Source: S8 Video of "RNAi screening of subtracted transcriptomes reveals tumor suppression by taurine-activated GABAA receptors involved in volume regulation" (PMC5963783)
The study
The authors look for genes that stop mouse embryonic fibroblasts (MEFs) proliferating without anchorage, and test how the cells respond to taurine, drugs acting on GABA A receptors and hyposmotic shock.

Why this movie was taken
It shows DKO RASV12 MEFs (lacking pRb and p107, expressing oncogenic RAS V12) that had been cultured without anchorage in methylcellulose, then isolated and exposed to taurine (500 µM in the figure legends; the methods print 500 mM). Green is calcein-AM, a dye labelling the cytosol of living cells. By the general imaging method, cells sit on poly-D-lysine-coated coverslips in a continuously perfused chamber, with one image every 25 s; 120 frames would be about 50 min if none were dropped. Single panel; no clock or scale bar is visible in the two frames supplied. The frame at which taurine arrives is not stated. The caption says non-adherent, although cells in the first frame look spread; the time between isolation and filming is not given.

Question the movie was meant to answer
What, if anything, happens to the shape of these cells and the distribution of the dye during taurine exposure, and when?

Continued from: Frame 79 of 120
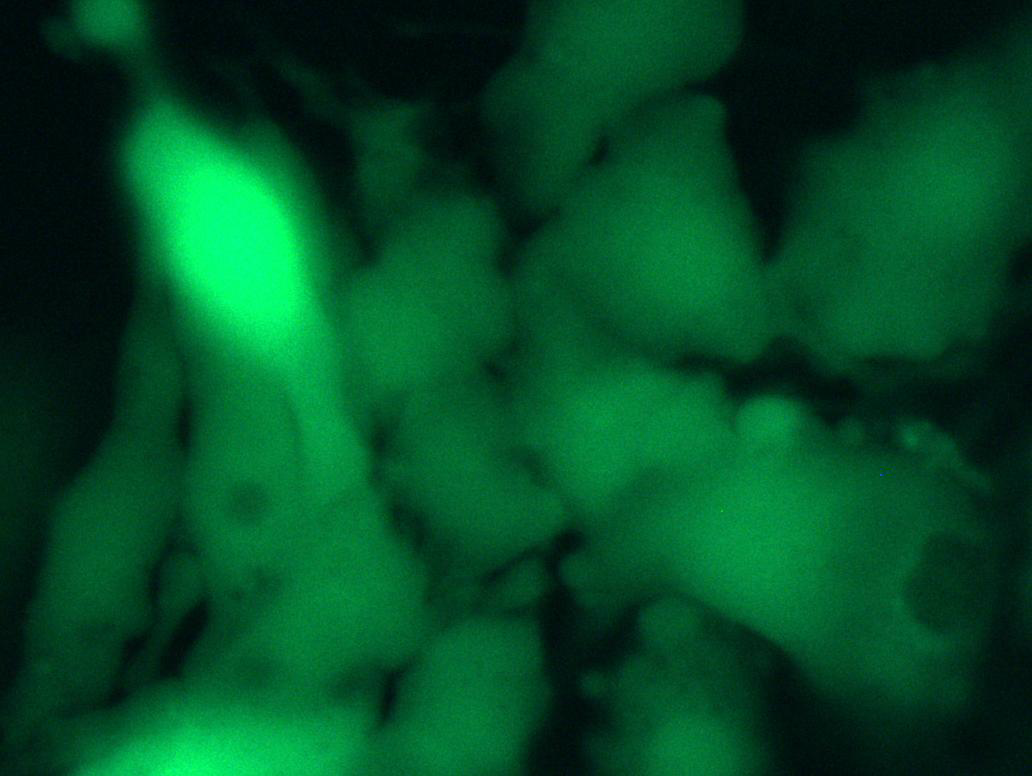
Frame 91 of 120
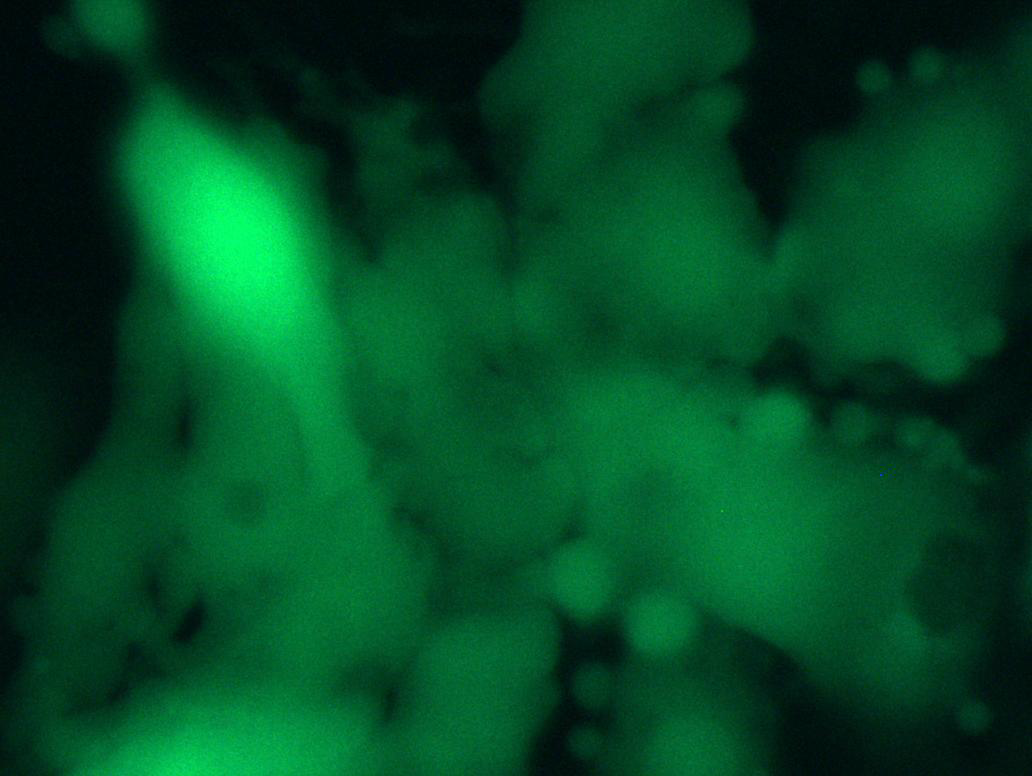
The cells are now blebbing widely. Over about five minutes (if no frames were dropped), the knob on the large cell's tapered end inflates steadily into a sphere, and the bulge on the cell below rounds up by about frame 85 and then enlarges slowly. New spheres also appear on the upper margin of the neighbouring large spread cell from about frame 81, and later on its lower edge.

All fill with calcein, so cytosol flows into them behind a sealed membrane. The tracked blebs keep growing without retracting; in other cells, contractile blebs usually retract within a minute or two as a new actin cortex forms. Sustained pressure from water entry, with poor cortex repair, therefore fits better than contraction alone.

Gaps between central cells narrow further and margins merge, consistent with swelling. Dimming and softer cell bodies may partly reflect focus, but several bleb edges stay distinct. The cavity in the large cell persists without refilling. Taurine remains a plausible trigger, but neither its arrival nor chloride entry is shown.

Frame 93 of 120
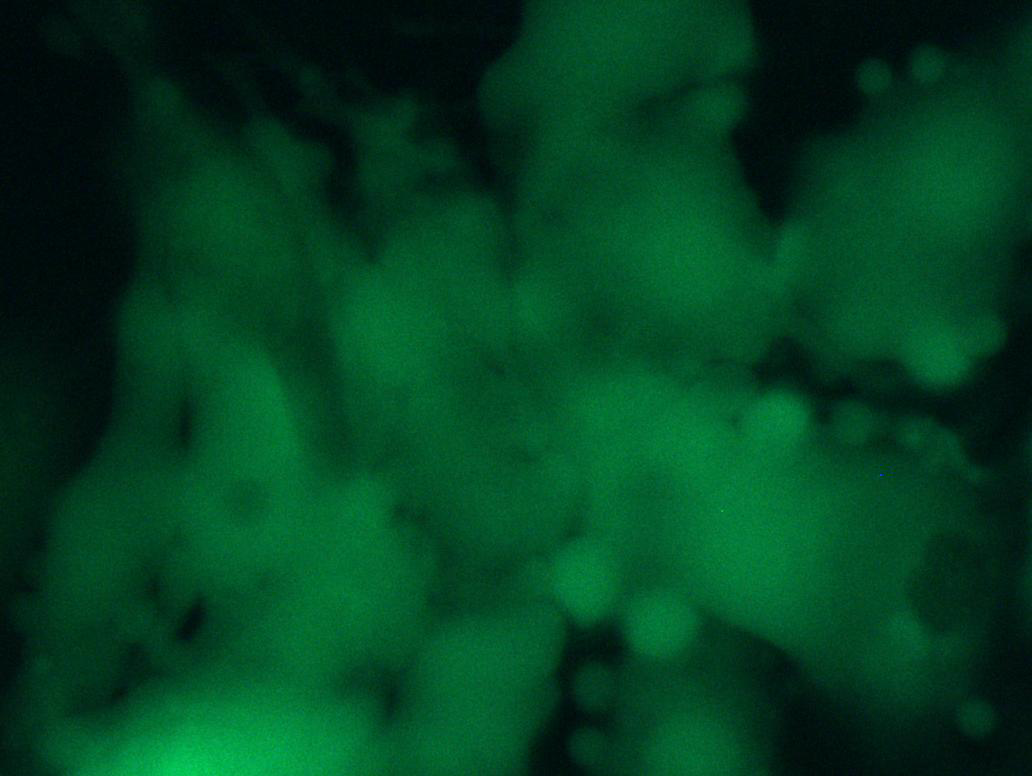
The bright spindle-shaped cell has probably ruptured. At frame 92 its body dims by about a tenth and its lower process loses its distinct edge. Within the next interval, about 25 s if none were dropped, most of the remaining calcein disappears from the body, the process and the rounded swelling at its upper tip. Loss from all these parts together fits one connected cytosol draining through a large membrane breach. The body does not visibly slide away first, and a faint shape remains in its place, so sudden detachment is less likely, though underlying neighbours could supply that residual signal.

The neighbours keep their dye and shape, so failure is cell by cell. The established blebs elsewhere persist, with at most slight growth. Prolonged swelling may have stretched this cell's membrane past its limit, but the frames do not show the breach or link it to taurine. The earlier edge cell leaked over minutes, whereas this one empties within one interval, which suggests a much larger breach here.

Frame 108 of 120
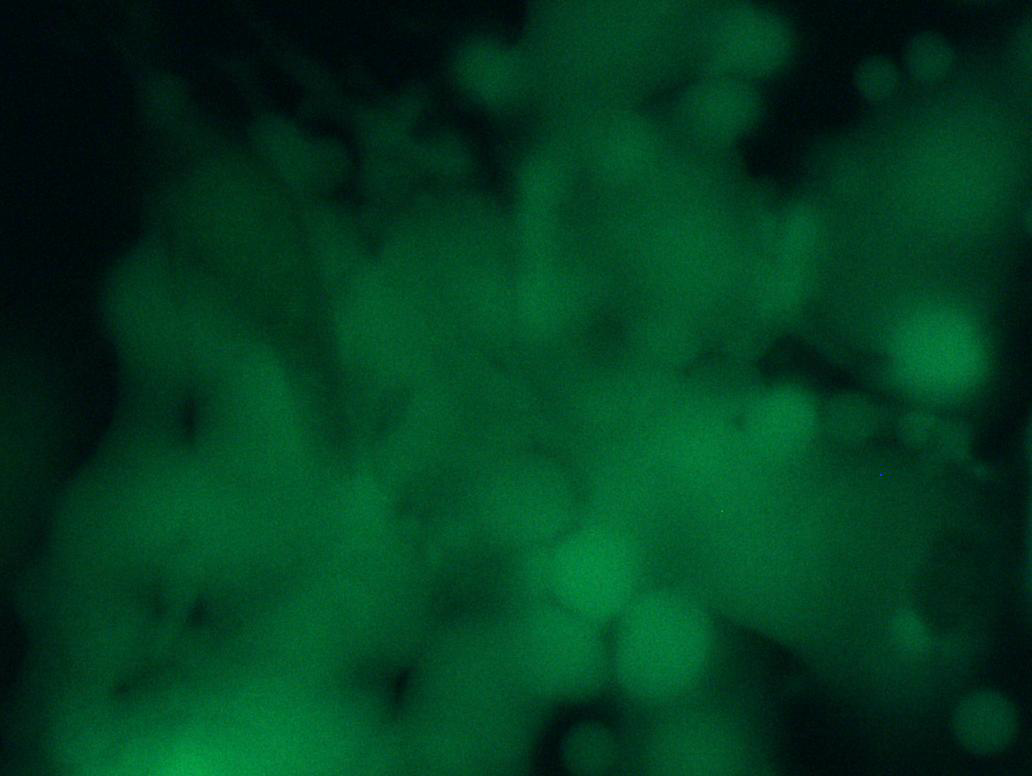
The swelling is now reaching most cells, and their blebs keep inflating over about six minutes (if no frames were dropped). The sphere on the cell below the large cell's tapered end widens steadily by about a fifth, then within one interval at frame 107 abruptly lengthens into a larger oval, perhaps because more membrane tore free of the cortex or a second bleb joined it. The adjacent lower cell pushes out a broad new bulge that partly closes the gap between them. The large spread neighbour's uneven lower bleb becomes one bigger sphere by about frame 101, probably by absorbing the smaller lobe beside it, and ends nearly half as wide again. From about frames 93–96, the upper cells also grow rounded bulges along their margins. The large cell's upper blebs barely change, so growth depends on local cortex strength, perhaps where attachment is weakest.

No further cell visibly empties, so calcein-filled blebs still mark sealed membranes. Cell bodies dim while blebs stay bright; dilution, bleaching and focus could all contribute. The dye-poor vacuole fades from view by frame 108, perhaps hidden by thicker cytosol or defocus. Progressive growth without retraction strengthens water-driven swelling, but not taurine as its proven cause.

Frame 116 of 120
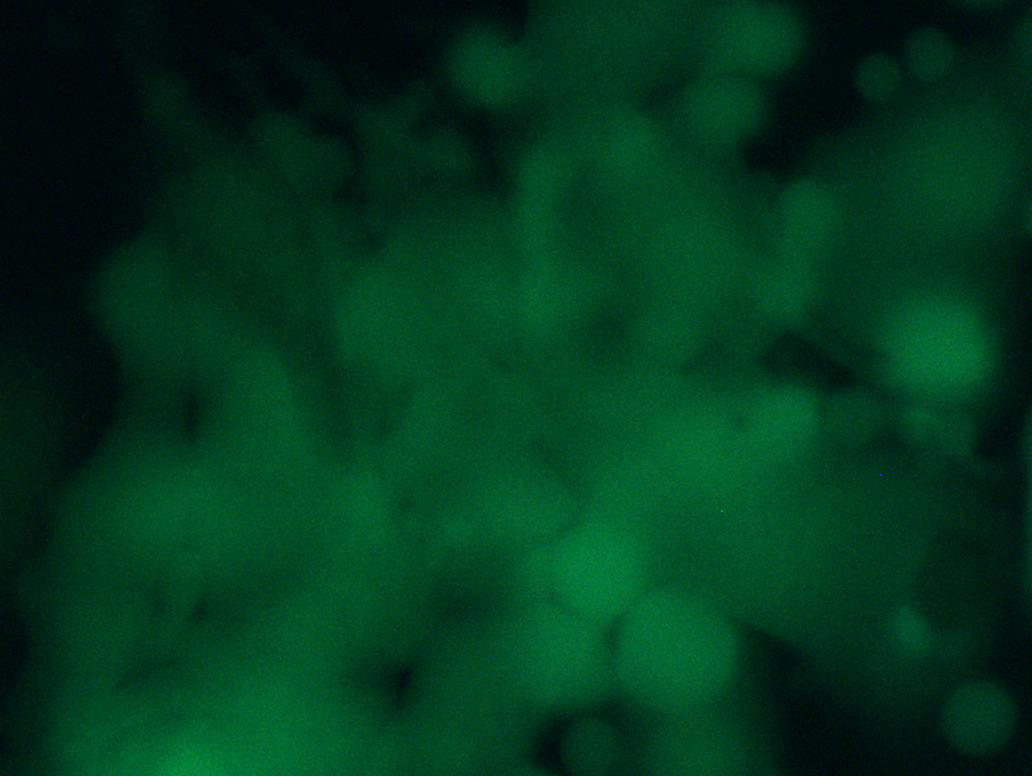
The cells are still swelling, and fluid is still entering blebs that lack the cortical strength to resist it. Where the large cell's tapered end meets the cells below, the largest sphere widens by roughly a quarter over about 200 s (if no frames were dropped), fastest up to about frame 112. If it is truly spherical, its volume has about doubled. It dims little, so dye-bearing cytosol probably still enters from the cell body; water alone should dilute its calcein more. Because lipid bilayers stretch only a few percent, the added surface must come from unfolded membrane, flow from the cell body or vesicle fusion.

The upper cell's bulges enlarge modestly, and a narrow projection from a neighbour rounds into a club-shaped lobe. The small paired blebs barely change, so inflation remains local. The main bleb's slowing could mean rising membrane tension, cortex rebuilding or falling pressure. No further cell visibly empties and the established blebs do not retract, but taurine is still not shown to be the cause.

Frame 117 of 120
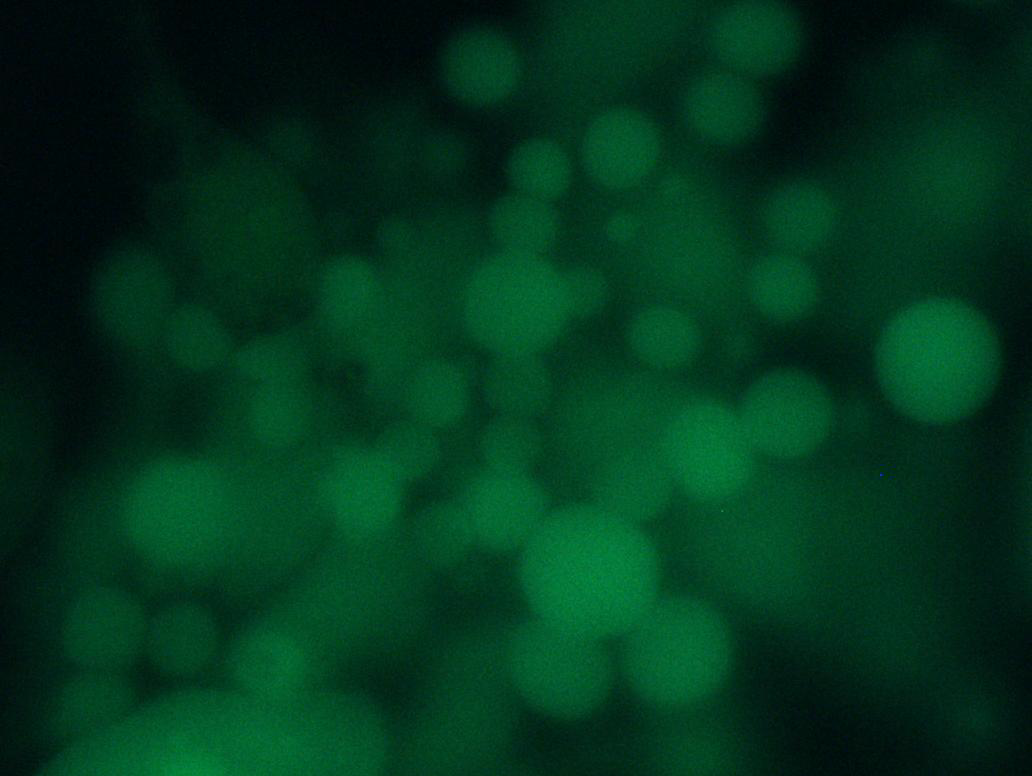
The cells have been blebbing from their upper surfaces too, so the swelling is far more extensive than the flat outlines showed. Dozens of smooth, calcein-filled spheres become distinct across nearly every cell within one interval, about 25 s if none were dropped. They almost certainly did not all inflate now: several match hazy bright patches already present, while the small paired blebs and other low-lying spheres vanish at the same moment, so the focal plane has probably moved up.

Each sphere holds dye evenly behind a crisp edge, so those membranes are still sealed, although some may already have pinched off. Such round, smooth shapes suggest internal pressure pushing on membrane with little supporting cortex, which fits water entry. My earlier statement that inflation remains local was too narrow, because it missed the upper surfaces. Out-of-focus blebs overhead probably also contributed to the earlier loss of cytoplasmic texture. When they formed, and whether taurine caused them, remains unshown.

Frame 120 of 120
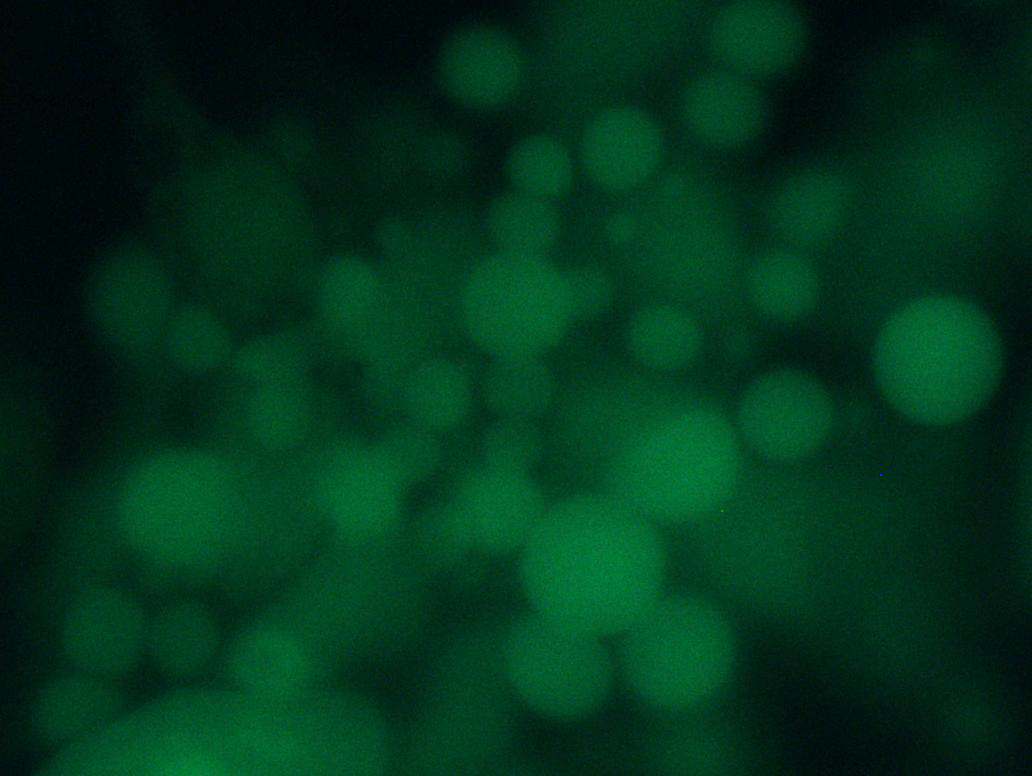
The blebs are now coalescing as well as inflating. Between frames 118 and 119 (about 25 s if none were dropped), a bright bleb and its dimmer neighbour above the central cells become one smooth oval body and draw away from a third sphere beside them. The dimmer side brightens to nearly match the other, so their calcein has probably mixed, which simple overlap would not readily explain. Most likely the membrane peeled off the cortex holding apart two blebs of one cell, and tension then rounded the shared surface. Membrane fusion is also possible.

The two largest spheres each widen by about 3%, mostly in that same interval, so a slight focus change may contribute, and a few peripheral blebs shift outward or tilt. Most others hold their size, none clearly retracts, and none visibly bursts. The movie therefore ends with many membranes still sealed but poorly held by cortex. Sustained water entry remains the best explanation; taurine-driven chloride uptake is plausible, but without an arrival time or control it is unproven here.

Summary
Fibroblasts keep their volume by balancing ion and water fluxes, while a cortex of actin and myosin holds the membrane to the cell body. Here that control apparently failed gradually. Times assume 25 s per frame with none dropped. At first the cells were spread, with calcein-bright nuclei and mottled cytoplasm. By 15 min (frame 36) nuclear contrast was falling, partly through focus, and by 26 min (frame 64) cell bodies looked fuller and mottling was mostly gone.

Blebs became clear from about 32 min (frames 77–81), then grew without visible retraction, which fits water-driven pressure on a poorly supported membrane. One edge cell faded from about 9 min, put out a lobe, and from 17 min (frame 41) drained in place over a few minutes. The bright spindle-shaped cell lost most of its calcein within about 25 s at 38 min (frames 92–93), probably by rupture. A focus change at 48 min (frame 117) revealed dozens of calcein-filled spheres over nearly all the cells. By about 49 min at least two had apparently merged, and the rest remained mostly sealed.

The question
The movie answers the shape and dye part clearly, but the link to taurine only partly. The cells appear to swell slowly (frames 36–64), bleb widely from frames 77–81 and end covered in large spheres (frames 117–120). Calcein spreads from a pattern brightest over nuclei to an even cytoplasmic signal, then enters the blebs. Overall it dims, partly in steps shared by the whole field (about 13%, 7% and 5% at frames 21, 48 and 64) that are probably illumination or focus, and otherwise through some mix of dilution, bleaching and leak.

Softening alone is weak evidence of swelling: in the study's movie of p53-knockdown cells in taurine (S10), similar softening reversed on refocusing and no field of large spheres formed. Attached RAS V12 cells in taurine (S6) did not visibly bleb either, while attached DKO cells in taurine (S2) grew bright spheres late, from about frame 99. These comparisons make the blebbing here more than a general effect of imaging, and fit a taurine response, but they are single fields. Taurine's arrival is unstated and this movie has no control of its own, so neither delay nor mechanism can be assigned. Swelling is inferred from outlines, since volume was not measured.

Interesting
1. *An inclusion that kept its own dye.* The large cell's inclusion was dimmer than its surroundings at first, brightened by about a quarter by frame 16, and then kept most of its signal while the host nucleus lost more than half. It emptied at frames 71–74 while the host stayed labelled. It could be an engulfed cell or a vacuole (moderate confidence that it was a separate compartment, low on which). Membrane and DNA dyes with confocal stacks would distinguish them.

2. *Blebs that grow without retracting.* In other cells blebs retract within 1–2 min (PMC4632591). Cortex repair may be failing here, or pressure may outpace it (moderate confidence). Loss of cytoskeletal support plus osmotic pressure gives the same sequence of blebbing then rupture in energy-starved cells (PMC3513597). LifeAct and myosin reporters, blebbistatin and raised external osmolarity would separate these.

3. *Uneven rupture.* The two brightest cells in the first frame, the edge cell and the spindle cell, both lost their dye while their dimmer neighbours stayed sealed; a third very bright cell at the lower field edge kept part of its signal. Phototoxicity from a heavy dye load, or a smaller membrane reserve, could explain this (low confidence). Varying calcein and light dose, with propidium iodide and taurine-free controls, would test it.

